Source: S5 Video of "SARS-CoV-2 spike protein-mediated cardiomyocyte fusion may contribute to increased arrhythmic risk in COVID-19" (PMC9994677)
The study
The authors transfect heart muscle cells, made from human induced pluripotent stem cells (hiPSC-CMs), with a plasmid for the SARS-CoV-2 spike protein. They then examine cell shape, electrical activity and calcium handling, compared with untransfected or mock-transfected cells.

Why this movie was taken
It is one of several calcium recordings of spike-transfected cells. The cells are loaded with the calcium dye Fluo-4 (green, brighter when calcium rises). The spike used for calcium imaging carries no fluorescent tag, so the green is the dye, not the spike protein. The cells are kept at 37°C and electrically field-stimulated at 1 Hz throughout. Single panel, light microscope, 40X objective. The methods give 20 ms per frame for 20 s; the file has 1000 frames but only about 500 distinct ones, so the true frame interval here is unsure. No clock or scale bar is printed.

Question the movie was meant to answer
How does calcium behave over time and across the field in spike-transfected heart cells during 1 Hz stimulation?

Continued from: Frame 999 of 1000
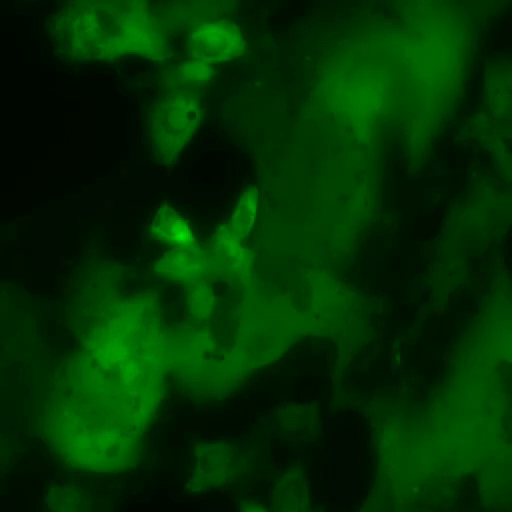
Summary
In these heart muscle cells, each 1 Hz stimulus should open L-type channels, trigger ryanodine receptors and raise calcium in coupled cells together, before SERCA and the sodium-calcium exchanger clear it. Here that beat survives but is weak, and slow waves dominate. (Times use 20 ms per frame, because the sister recordings beat every 50 frames.) All 20 stimuli are followed by a shared rise that peaks within about 0.2 to 0.3 s: 2 to 3% of the field signal, larger in the spindle and other small cells. On top of it, a patch of the lower cluster and the large upper cell began the movie in slow waves and had largely recovered by frame 253 (5 s). Near frame 405 (8 s) a wave started at the lower edge of the central unit. It moved up past about a dozen round bodies, probably nuclei, stopped near frame 740 (15 s), and had nearly cleared by frame 835 (17 s). Calcium fell first in the cytoplasm and later in the probable nuclei. The wedged cell gave two full releases, peaking about 9 s apart, and the large cell's two peaked about 15 s apart. At the end only the weak beat remained.

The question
The movie answers largely. In this spike-transfected culture, calcium does follow 1 Hz pacing, but with small transients (for example after frames 129, 629 and 979), while large releases are local, slow and wave-like. Frames 405–740 show the central wave advancing smoothly through seven stimuli, and frames 577–835 its ordered recovery. The wave did not start at a stimulus, nor did the large cell's second release. Both full releases of the wedged cell did (frames 279 and 729), as did several brief local releases in the lower cluster (frames 629 and 779), so pacing may trigger some of them. In the sister recordings, untransfected and mock fields beat strongly (about 40% and 180% of the field signal) with almost no slow releases; one spike field keeps a 17% beat alongside a similar wave. That supports a link with spike, but each is a single field. The movie cannot show which cells express spike, or which are myocytes.

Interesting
First, about a dozen probable nuclei share one wave (frames 543–729), suggesting a syncytium; spike-expressing myocytes do form syncytia with nuclei in clusters or rosettes (PMC8610601). I am fairly confident they share calcium signalling, but only moderately confident of fusion, since tightly coupled myocytes could look similar. A nuclear dye with a membrane label, dye injection with gap junctions blocked, and a fusion-dead spike would test this.

Second, the probable nuclei stay bright about 0.8 s longer than the cytoplasm beside them (frames 577–759). Slower nuclear decay, with exchange through pores, is known in paced rat myocytes (PMC6373492), and could prolong calcium-dependent gene regulation. Confidence is moderate, because some nuclei saturate the image; nuclear- and cytoplasm-targeted sensors would separate these.

Third, after its wave the central unit settles roughly 20 to 40% below its earlier Fluo-4 level, while the cluster beyond is unchanged, so bleaching is unlikely. The wedged cell also drops below its starting level, and the large cell's signal creeps up for seconds before releasing again. This suggests calcium building up until release discharges it, and waves could then recur with reloading. The pattern is clear, the mechanism a guess; dye loss or shape change could contribute. Longer recordings with caffeine tests of store content, ryanodine- or IP3-receptor blockers and a ratiometric dye would decide.

